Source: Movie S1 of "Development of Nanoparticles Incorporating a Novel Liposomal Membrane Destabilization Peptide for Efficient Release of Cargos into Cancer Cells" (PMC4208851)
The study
The authors build liposomes (EPC/DOPE/CHEMS lipids) carrying LMDP, a synthetic peptide that mimics the transmembrane domain of Notch, a substrate of the membrane protease γ-secretase. They test how these liposomes (LMDP-lipo) and their contents behave with cell membrane fractions and with cultured cells.

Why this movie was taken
To follow LMDP-lipo over time on living A549 cells (human lung adenocarcinoma). The liposome membrane is labelled with CM-DiI (red) and the model cargo, calcein (green), is enclosed inside; red and green overlapping appears yellow. A grey image of the cell lies beneath the colours. Cells were given liposomes for 10 min at 4°C, the liposomes were removed, and imaging was done by confocal microscopy at 37°C. Single panel, no inhibitor mentioned. One image every 30 s for 10 min according to the caption (the methods say 30 min, but 21 frames fit 10 min). Scale bar 10 µm.

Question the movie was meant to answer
What happens to the liposome membrane label and to the calcein over time, where in the cell, and how fast?

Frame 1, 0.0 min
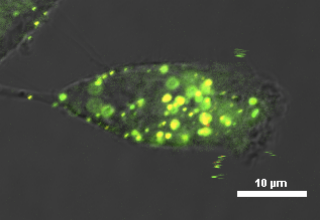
A549 cells take up particles that stick to their surface by endocytosis, then pass them through endosomes that acidify and fuse with one another. γ-Secretase, an intramembrane protease, sits in the plasma membrane and in endosomal membranes, so LMDP, as a Notch transmembrane mimic, could hold liposomes where it resides. DOPE/CHEMS bilayers are known to destabilise as pH falls, giving calcein a possible way out. CM-DiI follows the liposome lipid, while calcein, which crosses intact membranes poorly, reports the aqueous cargo. The movie can therefore test whether lipid and cargo stay together or part, and where.

This cell is polarised, with a thin tail at one end and a ruffled margin at the other, and it already appears loaded. Compartments up to about 2 µm across lie throughout the cell body, far larger than typical single liposomes, so they are probably endosomes or macropinosomes pooling many of them. Cold binding alone would not readily explain this; some uptake probably preceded the first image. Small puncta along the cell edge and tail may still be at the surface. Many compartments hold both labels, but others show mostly calcein, some as pale rings, so cargo and lipid are already unevenly distributed. A faint calcein haze between them could be early cytosolic release, out-of-focus vesicles or autofluorescence.

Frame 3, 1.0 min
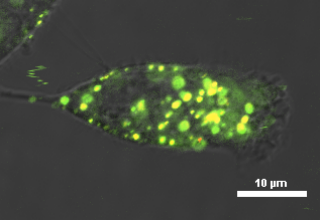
The cell is rearranging its loaded endosomes within tens of seconds and shifting them frontward, while both labels stay largely inside. The ruffled margin pushes out by about 1 µm, and the front two-fifths of the cell body goes from holding about 40% to about 50% of the area of dual-labelled compartments, so the load moves with or into the advancing front. Motors on microtubules probably carry individual compartments, although movement through the thin optical section makes identities uncertain. Toward the ruffled end, several dual-labelled compartments have gathered into an irregular cluster; its lobed outline suggests docking, with fusion possible but unresolved.

Lipid and cargo still differ locally. A CM-DiI-rich spot appears beside calcein-bearing compartments throughout, now against a calcein ring near the cell edge, as if lipid had collected in a membrane patch or a neighbouring vesicle that lost its calcein. One pale calcein ring now looks filled, which could be content mixing or a different focal level.

The haze shows no sustained rise. The darker, vesicle-poor rear region is probably the nucleus; freely released calcein, small enough for nuclear pores, should enter it, so bulk cytosolic release is not evident yet.

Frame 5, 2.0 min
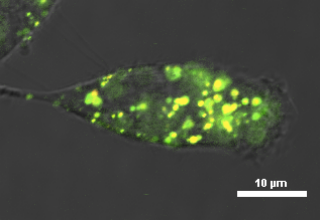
The cell keeps sorting its loaded endosomes through brief contacts as the load goes on shifting toward the ruffled front, and lipid and cargo still mostly travel together. Near the upper edge, two small dual-labelled vesicles sit against a large calcein-rich compartment at 1.5 min. At 1.0 min a similar pair already bordered a broad, pale body there, so the three may have moved frontward together as the compartment came into focus. By 2.0 min one small vesicle remains distinct at its rim and the compartment looks uneven inside, as expected from docking, perhaps with fusion or lipid delivery to one membrane patch. Toward the tail, a three-lobed group with a CM-DiI-rich cap appears after an image in which most of that area held only faint calcein, so its members may have converged there or re-entered the focal plane.

The cluster near the ruffled end has spread into separate groups, favouring reversible docking over complete fusion. The calcein ring at the lower edge is no longer visible; departure from the section, rupture and merging all remain possible.

Calcein haze is patchy around the front, probably out-of-focus compartments, though local leakage cannot be excluded. The presumed nucleus stays dark, arguing against widespread cytosolic release.

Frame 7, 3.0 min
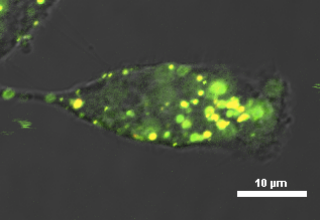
The cell keeps bringing loaded endosomes together and separating them, and its load is now clearly weighted to the front: about two-thirds of the dual-labelled area lies in the front two-fifths of the cell body, up from about 60% at 2.0 min. Near the upper front edge, a calcein-rich compartment has a bright dual-labelled patch on one side at 2.5 min; by 3.0 min it is rounder and nearly uniform. Its calcein is almost unchanged, but its CM-DiI excess falls by about half, so a small partner leaving the section explains this better than fusion that spread all the lipid. The front cluster again packs into one mass and then resolves into separate bodies, so docking without full merging remains common.

Toward the tail, the three-lobed group is gone by 2.5 min. A compact, two-lobed dual-labelled body lies about 2 µm further rearward and rounds up in place by 3.0 min. It carries only about half the group's calcein, so not all of the group can simply have fused into it. Rounded, mainly calcein-bearing compartments now occupy the tail itself, consistent with motor-driven transport along its microtubules.

Pale calcein compartments reach the ruffled margin, showing that faint cargo there can still be enclosed. The presumed nucleus shows no clear rise, so widespread cytosolic release remains unsupported.

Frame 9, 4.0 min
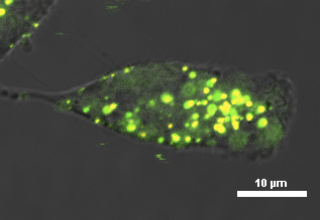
The cell keeps redistributing its loaded endosomes, and calcein still stays mostly inside. The ruffled margin has advanced about 2 µm since the start, and the share of dual-labelled compartments toward the front levels off at about two-thirds. By 4.0 min the front cluster has resolved into many distinct bodies, several nearer the ruffled margin, consistent with short motor-driven moves and undocking, though focal shifts also change which vesicles are seen. Rounded, pale calcein bodies about 3 µm across appear just behind the margin at 3.5 and 4.0 min, possibly macropinosomes or out-of-focus endosomes; their outlines show that this faint calcein is at least partly enclosed. The large rounded compartment near the upper front edge is smaller and dimmer by 3.5 min and has no clear counterpart at 4.0 min.

Calcein-rich bodies touching a CM-DiI-rich partner recur, including a pair near the tail base, so lipid and cargo are still incompletely mixed. One calcein compartment remains in the tail at 3.5 min, probably the one from the tail neck carried about 2 µm outward, and is gone by 4.0 min; only a faint body remains, and it was already there at 3.0 min. Near mid-cell, a dual-labelled compartment seen at 3.5 min stays in place, so not all are moving.

The presumed nucleus and intervening cytoplasm show no sustained calcein rise, so there is still no sign of bulk cytosolic release.

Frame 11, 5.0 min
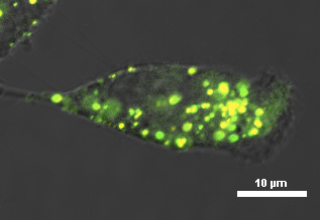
The cell keeps gathering loaded endosomes, most clearly at its lower edge. Separate dual-labelled bodies there form a short chain by 4.5 min, then a compact three-lobed group inside a calcein-bearing halo at 5.0 min. This fits docking, perhaps with aqueous contents shared before the lipid patches blend, although blur from a larger compartment could also make the halo. The front cluster tightens and partly loosens again, so most contacts still look reversible.

Near the tail, the earlier calcein/lipid pair has no clear counterpart. Broad, pale calcein bodies now lie there, either swollen, diluted compartments or ones out of focus. A bright dual-labelled compartment fills the tail neck, where only a faint body lay at 4.5 min, so loaded endosomes still reach the tail.

A small CM-DiI-rich spot near mid-cell stays within about half a micrometre of its 4.0 min position. It carries calcein too, but roughly half as much as the bright dual-labelled bodies, so its lipid is enriched over its cargo without being free of it. Calcein haze along the ruffled front is patchy and the presumed nucleus stays dark, arguing against bulk release.

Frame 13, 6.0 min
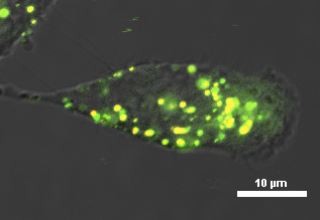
The cell now sends part of its dual-labelled load back along the lower edge, so the frontward shift partly reverses: the front share falls from about 63% to 53%, while bright bodies line up toward the tail. At the lower edge, the three-lobed group stays in place while its lobes round up into one compact dual-labelled body by 6.0 min, as expected if lipid and cargo merged. Its summed lipid and calcein drop by about a fifth by 5.5 min and then hold, so a member may have left as the rest merged or overlapped. Near the upper front edge, a pale calcein compartment with a dual-labelled vesicle at its rim at 5.5 min becomes brighter, with a dual-labelled patch inside it; fusion would explain this, as would refocusing or a vesicle lying over it. The front cluster packs into fewer, larger masses.

The lone CM-DiI-rich spot near mid-cell gains a calcein-bearing neighbour, then an elongated body with lipid concentrated at one end lies there, probably docked vesicles or incomplete mixing. The tail-neck compartment apparently moves about 3 µm toward the cell body by 5.5 min, then is lost.

Calcein haze spreads over more of the ruffled front at 6.0 min without becoming brighter, possibly local leakage or out-of-focus compartments. The presumed nucleus remains dark, so bulk release is still unsupported.

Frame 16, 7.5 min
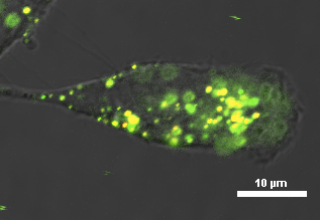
The cell's endosomes now show as compact dual-labelled ones that keep clustering and broad, pale ones seen mainly by calcein. The pale ones cannot be called lipid-free, because CM-DiI is hard to detect in anything this faint. The upper-front compartment that looked fused is a calcein ring again at 6.5 min with small dual-labelled vesicles beside it, so overlap or a brief contact fits better than fusion. Just inside the upper edge, a bright dual-labelled compartment at 6.0 min gives way to a pale body about 1.6 µm across at 6.5 min, then to one nearly 2 µm across some 2.5 µm further rearward. Swelling that dilutes cargo, leakage, drift out of focus or a different compartment could each explain this. A pale body about 4 µm across appears at the lower front edge, where a ring about 2 µm wide lay at 7.0 min, so it is probably overlapping compartments.

A calcein ring near mid-cell persists from 6.5 min, so some pale compartments are stable rather than bursting. Beside it, a calcein-rich body intermittently shows a pointed tip, possibly a tubule pulled by motors.

The front cluster packs tightly, then loosens by 7.5 min, while dual-labelled bodies assemble toward the tail. The lower-edge body stays compact until 7.0 min but shifts and then dims. The margin now lies about 2.5 µm ahead of its starting position. Faint calcein with scalloped edges fills the ruffled front around dark vacuoles. Leakage is possible, but free calcein should also spread to the presumed nucleus, which shows no clear rise.

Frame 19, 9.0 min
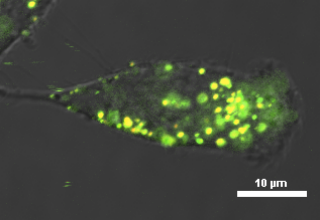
The cell keeps its loaded endosomes clustering and separating, while lipid and cargo remain unevenly shared. The front cluster loosens into an arc by 8.0 min. By 9.0 min it has regrouped, with several CM-DiI-rich spots set in a calcein-bearing mass, probably docked or partly fused endosomes whose lipid has not blended, although overlap looks similar. Near mid-cell, a CM-DiI-rich patch stays at one end of a calcein body that spreads and breaks up. The small CM-DiI-rich spot below it holds its place after its calcein-bearing neighbour goes. It keeps some calcein, though less than the bright dual-labelled bodies, so it remains relatively enriched in lipid.

The calcein ring persists, moving about 2 µm frontward and looking fuller. Its total calcein stays within about a fifth, so this compartment has not burst. The 4 µm pale body is gone within 30 s, leaving a ring about 2 µm wide at the same place, which supports overlap or focus rather than one swollen compartment that ruptured.

Calcein haze in the ruffled front is strongest at about 8.5 min, so local leakage remains possible. A small free dye should spread through the cytoplasm within seconds, however; haze confined to the front while the presumed nucleus shows no clear rise fits enclosed or out-of-focus calcein better.

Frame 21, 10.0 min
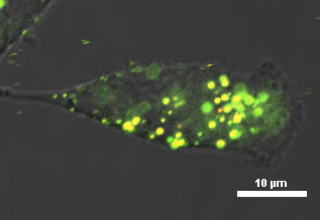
The cell ends the movie still joining and separating loaded endosomes, with most calcein enclosed and the margin no longer advancing. A bright dual-labelled body lies where the mid-cell calcein ring was at 9.5 min; by 10.0 min a fuller, nearly uniform calcein body with little CM-DiI lies about 1.5 µm away. If these are one compartment, fusion could have added cargo, but its calcein rises by about a third and partly falls back as the lipid signal goes, which fits a brief contact or overlap better. The front cluster merges into elongated masses, then resolves into rounded bodies, so most of these contacts again look reversible. At the lower edge, neighbouring bodies pack into a lobed dual-labelled group.

A second CM-DiI-rich spot settles beside the front cluster, while the earlier one stays put; both carry less calcein than the bright dual-labelled bodies, so lipid and cargo remain unevenly shared. Calcein haze retreats from the upper ruffled front, which argues against leakage building up there. A faint patch appears toward the rear, probably out-of-focus endosomes, though local release is possible. Calcein across the section falls by about a tenth in the last minute with no matching loss of CM-DiI, perhaps from bleaching, focus or dilution. Over 10 min, the movie supports rapid endosomal trafficking and uneven sorting of lipid and cargo, not bulk cytosolic delivery.

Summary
A549 cells internalise surface-bound liposomes into endosomes, which motors move and which can dock, fuse and sort their contents. CM-DiI follows the lipid and calcein the aqueous cargo. The cell is already loaded at 0 min, with compartments up to about 2 µm across, so early uptake was missed.

From 0 to 4 min the ruffled margin advances about 2 µm and the dual-labelled load shifts with it: the share in the front two-fifths of the cell body rises from about 40% to nearly 70%. Meanwhile endosomes gather and separate within 30 s steps, mostly as reversible docking. From about 5.5 min dual-labelled bodies also line up along the lower edge toward the tail, and the front share falls to 53% at 6 min before recovering to about 60%. Around 5–6 min a three-lobed group at the lower edge rounds into one body, the best candidate for fusion, although it loses about a fifth of both labels as it does so and overlap could mimic it. By 7.5 min, compact dual-labelled endosomes coexist with broad, pale calcein compartments, which may be swollen, diluted or out of focus. At 10 min many bright, rounded bodies carry both labels, most of them ahead of the presumed nucleus or along the lower edge. That nucleus shows no clear calcein rise, apart from a faint late patch toward the rear.

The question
The movie answers this partly. Both labels are inside the cell, in endosome-like compartments, from 0 min. From 1 min to the end, a little over half of the bright bodies stay strongly dual-labelled and roughly a sixth stay calcein-rich but lipid-poor, so there is local sorting but no progressive parting of lipid and cargo. Pale bodies are weaker evidence of separation, because faint CM-DiI is hard to see; small CM-DiI-rich spots (5, 10 min) still hold some calcein. Compartments rearrange within 30 s. Total calcein in the section stays nearly level until about 9 min, then falls by about a tenth. Haze at the front appears from about 3 min and fluctuates as the margin advances. Local escape is possible, but free calcein should spread quickly through the cytoplasm and into the nucleus, so bulk cytosolic release is unsupported. Cargo could still leave the liposomes and stay inside the endosome, as reported for other liposomes in CV1 cells (PMC4376389). One thin section cannot separate fusion from overlap. Without an inhibitor or an LMDP-free liposome, the movie cannot show that γ-secretase is responsible.

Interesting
1. Loaded endosomes shift toward the ruffled front mainly in the first 4 min, while the margin advances about 2 µm. They first move closer to the margin, then partly spread back. Forward flow with the protruding front, or dynein-driven gathering near a forward-lying centrosome, could each do this. I am fairly sure of the shift but unsure of the cause. Label the nucleus, centrosome and microtubules, then add nocodazole or a dynein inhibitor, and separately block protrusion.

2. Some compartments show calcein as a ring (0, 7.5 min), although a freely dissolved cargo should fill the lumen. Intact liposomes tethered to the inner face of the endosome, perhaps through LMDP, could do this; CM-DiI is weak there, but the display may hide faint lipid. A cargo-excluding interior is another option. The rings are clear, the explanation speculative. Use super-resolution or correlative electron microscopy, with LMDP-free liposomes.

3. A small CM-DiI-rich spot near mid-cell drifts only about 1 µm from 4 to 10 min and carries roughly half the calcein of bright dual-labelled bodies. It may be lipid sorted away from cargo, or an acidic lysosome dimming calcein. I am fairly sure of its persistence. Test with LAMP1, bafilomycin and a pH-insensitive cargo.

